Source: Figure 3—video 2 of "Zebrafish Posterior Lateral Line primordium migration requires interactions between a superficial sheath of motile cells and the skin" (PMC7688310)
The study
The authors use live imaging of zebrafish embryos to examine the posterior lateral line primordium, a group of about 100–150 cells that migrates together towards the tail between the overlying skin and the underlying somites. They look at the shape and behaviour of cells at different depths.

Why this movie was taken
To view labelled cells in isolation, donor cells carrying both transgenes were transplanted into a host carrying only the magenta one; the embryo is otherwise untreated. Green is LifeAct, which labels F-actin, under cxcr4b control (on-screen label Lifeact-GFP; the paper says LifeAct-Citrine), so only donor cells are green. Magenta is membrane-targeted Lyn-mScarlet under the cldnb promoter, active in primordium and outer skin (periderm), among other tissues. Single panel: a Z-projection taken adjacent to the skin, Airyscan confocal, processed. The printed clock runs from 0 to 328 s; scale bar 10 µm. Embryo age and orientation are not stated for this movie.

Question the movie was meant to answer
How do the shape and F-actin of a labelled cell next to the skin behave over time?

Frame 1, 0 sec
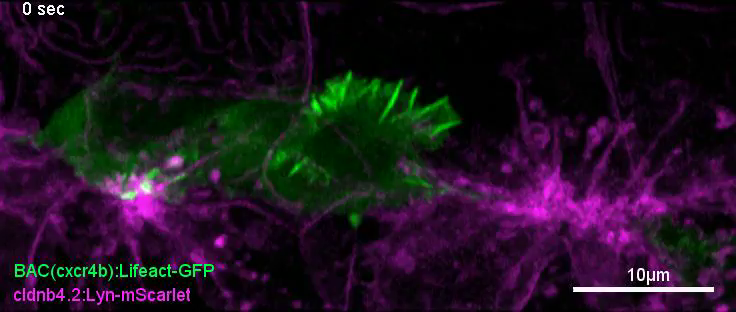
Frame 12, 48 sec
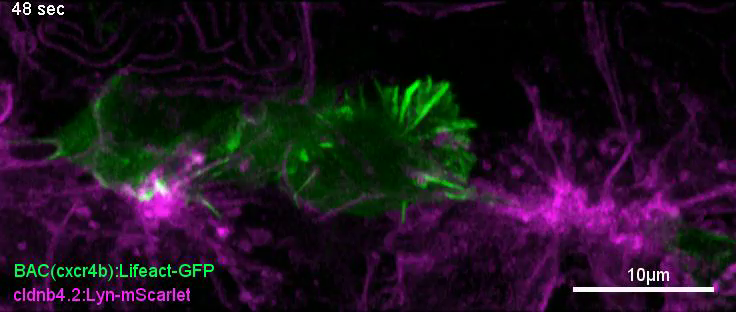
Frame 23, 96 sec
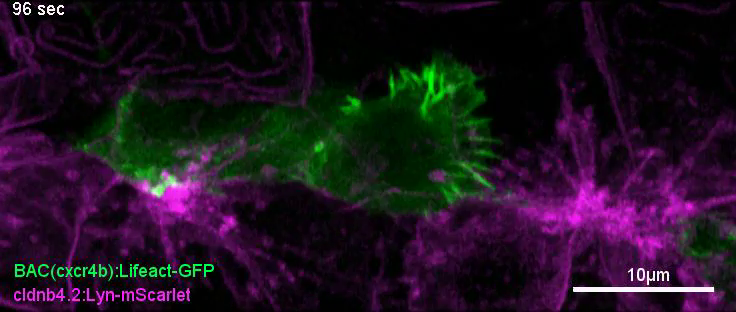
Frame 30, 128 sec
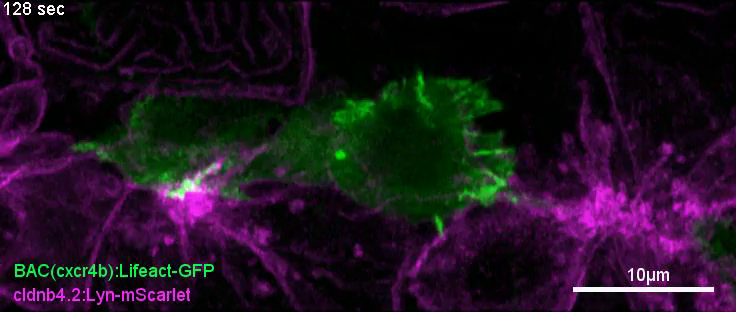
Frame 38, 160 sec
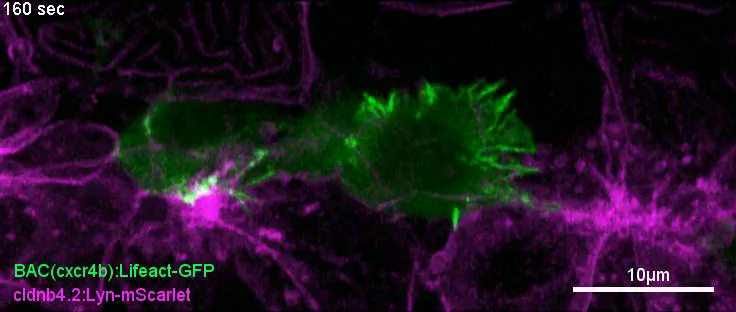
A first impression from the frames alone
A flat, crawling-type cell occupies the level of the rosette centres, between them and under the skin. The frames show a broad cell with a nucleus-like dark oval and a spiky or webbed F-actin protrusion advancing under fixed skin borders, in the same projection as the two foci. If the foci are rosette apices, this cell is neither a simple wedge tapering to one apex nor protruding only on the basal side. Inference: a thin layer of motile cells may cover or link the rosettes and use the skin as a substrate, so the group would be driven from its skin side as well as from the somite side.

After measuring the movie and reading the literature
Crawling cells beneath the skin cover the rosettes
In one fish embryo, a broad cell with a forward actin fan creeps under the skin between two rosette centres; it belongs to the sheath of superficial cells that the source paper itself describes, maps and tests.

First, what could not be tested: this movie is a single projection, so it cannot show that the cell and the rosette centres share a level, how flat the cell is, or whether it pulls on the skin.

The zebrafish lateral line primordium travels between skin and muscle, and its rear cells gather into rosettes whose tips meet at bright membrane foci. The first reader saw a broad cell with a spiky actin fan between two foci and proposed a motile layer that crawls on the skin.

The cell is real: 1 cell in 1 embryo, 42 unique images at 8 s spacing. Skin borders barely move while the two foci advance 9.7 and 10.6 µm and the front of the cell 13.0 µm. In a symmetric window 69-77% of bright actin lies ahead of the nucleus, and most of it does so in 33-40 of 42 images depending on threshold; at the start it does not.

Against a strong crawling claim, the cell body moves no faster than the foci, and its distance from the rear focus shrinks slightly, from 15.5 to 14.3 µm. The edge extends forward, but the body may be carried along.

Skin-side fans recur by eye in 4 of 5 movies opened. In the one skinned superficial panel blebs dominate. In the low-power movie two of three tracked ridges stall without skin and move at 0.62 and 0.78 µm/min as it heals; a trailing one stays put.

The best explanation is a superficial primordium cell, one of a sheath above the rosette tips. The source paper says this in its title and abstract, shows the depth in section, maps nuclei in 10 primordia, plots forward bias, and prints this same cell as Fig 3C. Skin removal, the proposed test, is its Fig 4, with blebs in Fig 5.

That the group is driven from its skin side is only partly established. Skin removal also alters basal protrusions and height. Matrigel restores basal but not superficial direction and does not rescue migration. The authors decline to infer traction with certainty from actin flow, and later modelling assigns sheath force as an assumption.

Cautions: speeds are about twice the paper's usual value, Fig 3C times do not match the movie clock, and two donor cells are visible where the legend says one.

Verdict: correctly seen in one cell, and already the main finding of the source paper (PMC7688310). Nothing new remains. Towing of a rosette through a retained tip is untested.

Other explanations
1. Rosette (wedge) cell caught in the projection. For: no z data. Against: broad body and nucleus in the skin-adjacent projection, whereas rosette cells have basal nuclei and little apical protrusion. About 2%.
2. Leading mesenchymal-like cell. Against: it lies between two rosette foci, behind the front one. About 1%.
3. Fan belongs to skin or is drift. Against: only donor cells carry LifeAct, and skin borders barely move while the front advances 13 µm. Under 1%.
4. For the driving claim only: skin acts by confinement or matrix, and the superficial cell is carried along. For: the cell body does not outrun the rosettes. Against: Matrigel does not restore migration. Open, about 40%; a later integrin study discusses rear-generated pushing instead.

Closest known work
PMC7688310 (opened; source, nearest): same cell and same claim, with depth, polarity, Fgf and skin-removal tests. Nothing is left as new except my measurements of this one movie.
PMC12190344 (opened in passages; bioRxiv 2025): models a sheath under the skin and assigns it migratory force, citing the source; a simulation.
PMC13286361 (opened in passages; 2026): laminin and integrins in primordium migration, rear-generated pushing; I found no superficial sheath in the passages read.
PMC13405218 (abstract only): apparent published version of the 2025 preprint.

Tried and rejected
Tracking the rear of the green mask failed because thresholding splits the two donor cells (rear jumps from 45 to 187 px). The first polarity figure, 85%, came from a forward-biased window and is replaced by 69-77%. The nucleus track is rough and is used only as evidence that the body does not clearly outrun the rosettes. Red inside bright green areas is suppressed, probably by video colour compression, so faint red outlines there are not read. Cross-correlation in Fig 3-video 1 gave about 61 px (roughly 2.7 µm) in 295 s, but in the direction of negative displacement and with unstable y shifts; its sign depends on the shift convention, so it is not used as support.

